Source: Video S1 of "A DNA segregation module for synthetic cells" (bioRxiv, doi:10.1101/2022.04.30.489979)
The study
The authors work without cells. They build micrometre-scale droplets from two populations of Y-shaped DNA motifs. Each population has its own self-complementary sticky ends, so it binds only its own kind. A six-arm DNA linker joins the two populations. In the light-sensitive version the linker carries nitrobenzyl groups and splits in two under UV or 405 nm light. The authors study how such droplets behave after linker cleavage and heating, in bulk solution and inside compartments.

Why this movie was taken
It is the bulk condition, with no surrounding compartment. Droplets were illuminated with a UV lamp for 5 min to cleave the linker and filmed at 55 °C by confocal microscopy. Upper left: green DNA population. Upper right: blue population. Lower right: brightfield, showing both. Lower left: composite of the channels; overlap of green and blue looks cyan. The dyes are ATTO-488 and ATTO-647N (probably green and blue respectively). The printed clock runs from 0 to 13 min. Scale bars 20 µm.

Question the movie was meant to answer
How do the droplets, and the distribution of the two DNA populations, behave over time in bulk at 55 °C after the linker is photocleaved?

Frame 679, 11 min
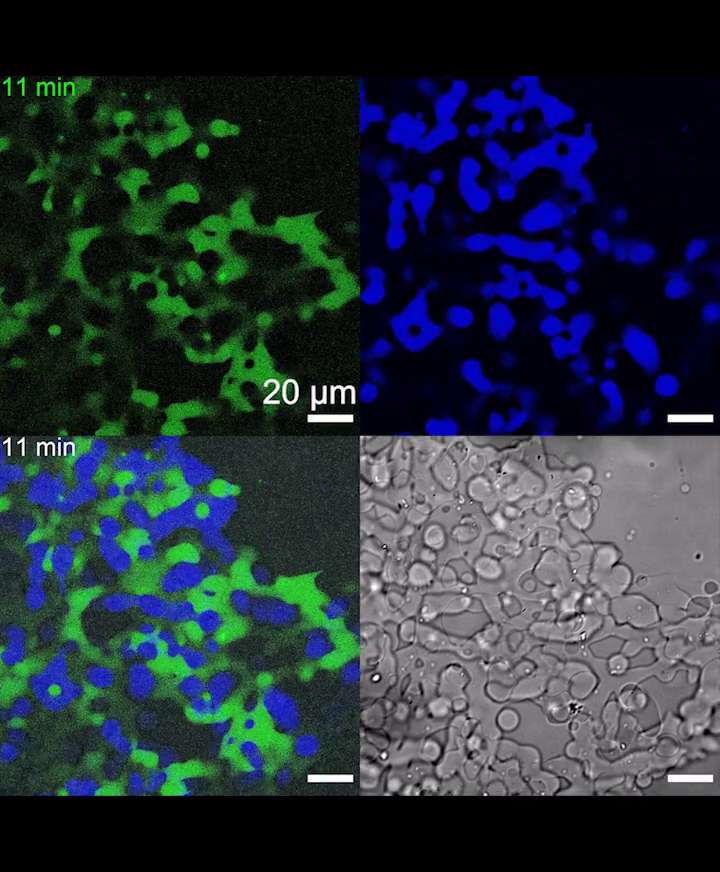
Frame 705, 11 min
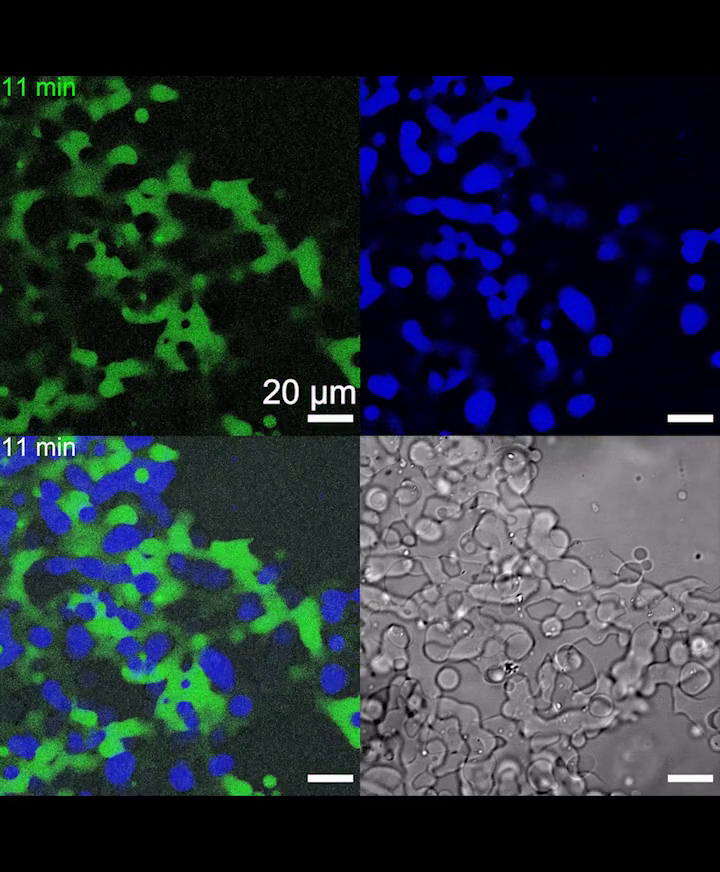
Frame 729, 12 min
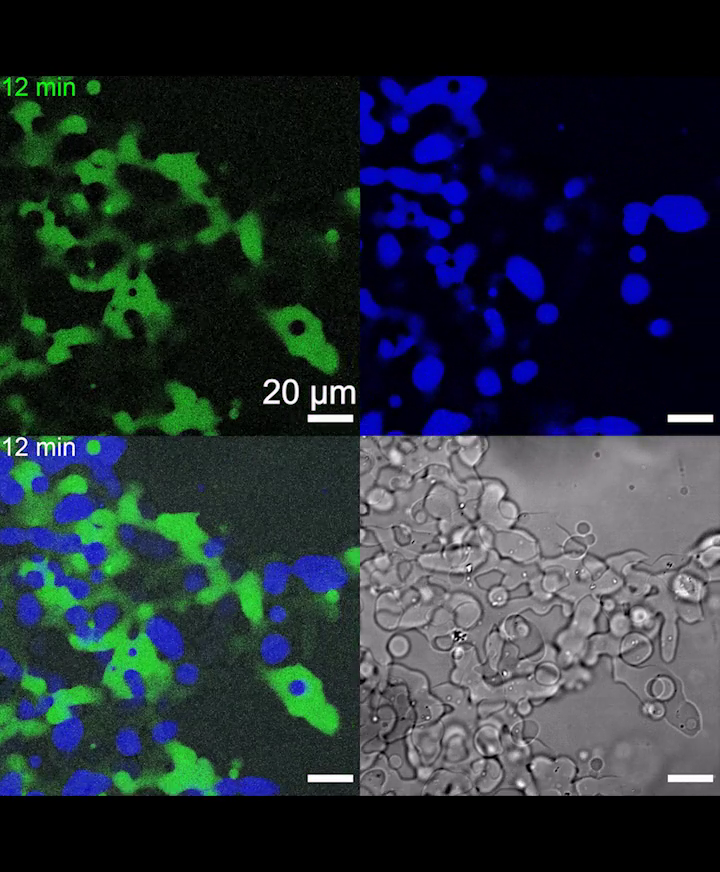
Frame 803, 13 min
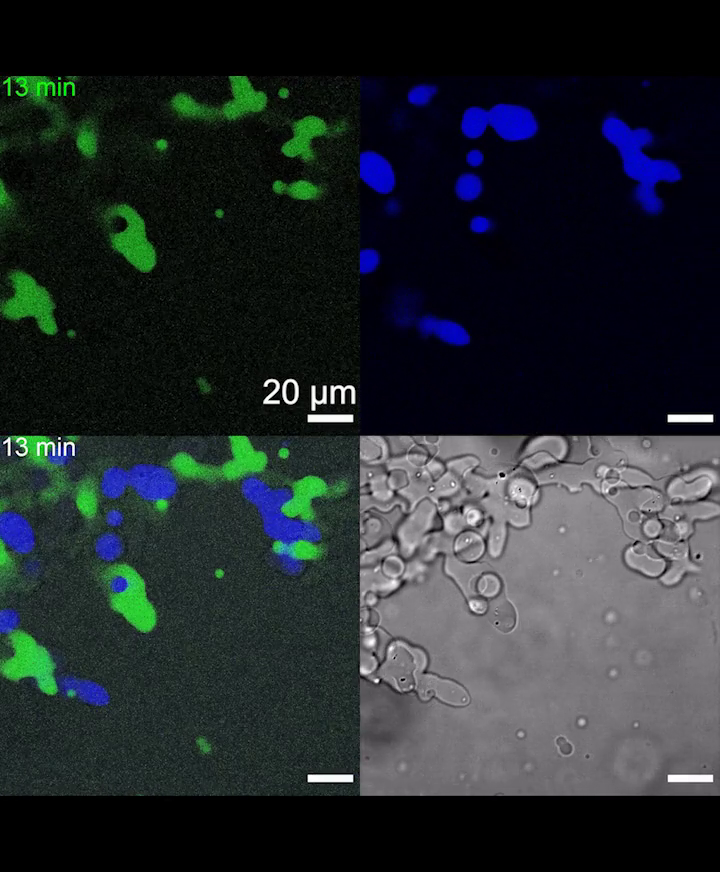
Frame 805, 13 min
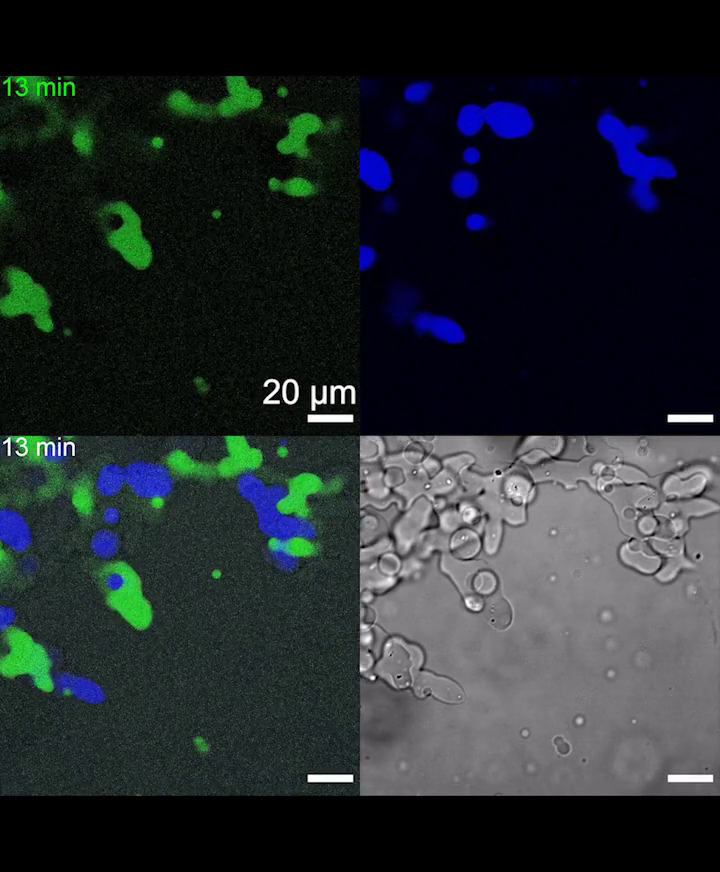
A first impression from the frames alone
Line of ATTO-647N beads of unequal size shortens without merging. Seen: a small round droplet, a larger one and the enclosed inclusion form a line from the two-lobed body. The line persists to the end while neighbouring centres move closer (roughly 10–20%, estimated from the contact-sheet close-ups) with no fusion. The notes treat the inclusion and two-lobed body but not this line. Inference: the unequal sizes and alignment are what a broken ATTO-647N thread with a satellite bead would leave, perhaps inside an ATTO-488 arm partly outside the section. If so, the inclusion is the last bead of that thread rather than a separately engulfed droplet. No break-up was seen, and chance alignment is possible.

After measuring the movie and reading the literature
Bead line shortens inside a contracting clump
In one movie, three unequal blobs of one DNA liquid lined up near a border drew about 16% closer over the last 90 frames without merging while nearby landmarks also moved together, and the movie does not show whether a broken thread made them.

Depth, a shared sleeve and the origin of the beads could not be tested: the movie is a single optical section, and the line enters the field already formed. What follows concerns one line in one movie.

After linker cleavage the two DNA liquids separate, and by 11 min the field shows the ragged border of a two-colour clump. There a small ATTO-647N bead, a larger one and an inclusion inside an ATTO-488 body form a bent line below a two-lobed ATTO-647N body.

The observation holds. All three objects were tracked in 46 of 46 kept frames from 715 to 805, and all three centre distances fell by 15-17% with sub-pixel scatter. The small-large gap narrowed from 13 to 9 px but did not close, and no fusion occurred. Brightfield agrees on direction but gives a smaller fall.

The line is not alone in contracting. Ten of ten brightfield landmark pairs outside it also approached, by 1-11% per 60 frames, and the ATTO-488 host shortened from 89 to 74 px. Other measurements go against contraction as the whole story: blue centroids in the line shortened more than an affine fit to other blue bodies in 21 of 21 comparisons, and one window predicted almost no shortening. Those windows overlap, the fits use 4-15 bodies, and brightfield tracking shows no excess. Shared contraction therefore explains part, possibly most. What drives it is untested.

Break-up of a thread is neither shown nor excluded. The line bends by 30-38 degrees, and jittered droplets give as many three-bead chains in 17-28% of draws. Green between small and large bead is above one side in 2 of 5 frames but never above both, so no sleeve is resolved. Brightfield shows the small bead as a lens-like spot and the large one as a crisp circle, suggesting different heights or shapes, and two overlapping circles at the inclusion. In favour, at 1 of 2 other sites examined closely, a blue column seems to resolve into drop, bead and body between frames 551 and 635, by eye only.

The paper measures segregation by colocalization and describes spinodal patchiness; bead lines and contraction were not found in the text, in Figs 1 and 2, or in the supplement text read. The three other movies offer no comparable border. Strings of immiscible DNA droplets that block one another's fusion are known under crowding (PMC13507995). This looks like an ordinary feature of a coarsening two-liquid network.

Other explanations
1. Broken ATTO-647N thread with satellite bead (about 30% as origin). For: unequal sizes, small bead between larger bodies; 1 possible analogue at frames 551-635, where a blue column seems to resolve into drop-bead-body (by eye, focus change not excluded). At the second site examined the body kept a tapering tail without bead formation. Against: already formed on entry; bend of 30-38 degrees; blue gap near background in 4 of 5 frames. 
2. Chance alignment of droplets (about 45%). For: jittered positions give at least as many 3-chains in 17-28% of draws in 4 of 4 frames, even with limits chosen after seeing the line. Brightfield suggests different heights or shapes. Against: motion is coherent, but so is that of the clump. 
3. Beads in an ATTO-488 sleeve (about 15%). Green in the small-large gap (16-22) exceeds one side in 2 of 5 frames but is below the other side in 5 of 5 (sides 18-31); it is 7-13 just below the large bead before rising at the host. No sleeve is resolved in section; the host outline does reach the large bead in brightfield, and an out-of-section sleeve is not excluded. 
4. Focus drift or tilt as main cause (about 20%). For: large-bead area falls 11-16%, host area 27%; blue and brightfield rates disagree; spot-to-centroid offset shifts by about 4-5 px. Against: the small bead keeps its area, and brightfield distances also fall. 
5. Inclusion is two stacked objects, or a droplet plus vacuole: suggested by two circles and the blue shoulder; unresolved without z.

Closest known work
Nearest opened: PMC13507995 (keyword passages). Immiscible DNA droplets form string-like networks of alternating A and B droplets under PEG, and one species blocks fusion of the other. Same: droplets of one DNA species kept apart within a two-species network. Differs: PEG-induced contact of preformed droplets, no linker cleavage, no bead spacing over time. Left as new: only the measured shortening of one line in one movie, without a shown cause. 
PMC11350047 (opened at keywords): division of A:B DNA droplets; no bead line in the passages read. 
PMC10044877 (opened at keywords): like Y-motif droplets fuse on contact; no threads in the passages read. 
PMC10275875 (abstract only): vacuoles in DNA nanostar droplets, relevant to the double-circle inclusion. 
PMC9611572 (abstract only): capillary thinning of polymer threads, general physics.

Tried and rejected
First tracker failed and a second broke at the near-duplicate frames; the corrected one followed all three beads. The 'far background' green value of about 55 in a check was discarded: its box overlaps the printed scale text. Brightfield template values are rough, since single templates can drift, but they go against an excess and are reported as such. A significant alignment was sought and not found. The break-up analogue was not quantified.

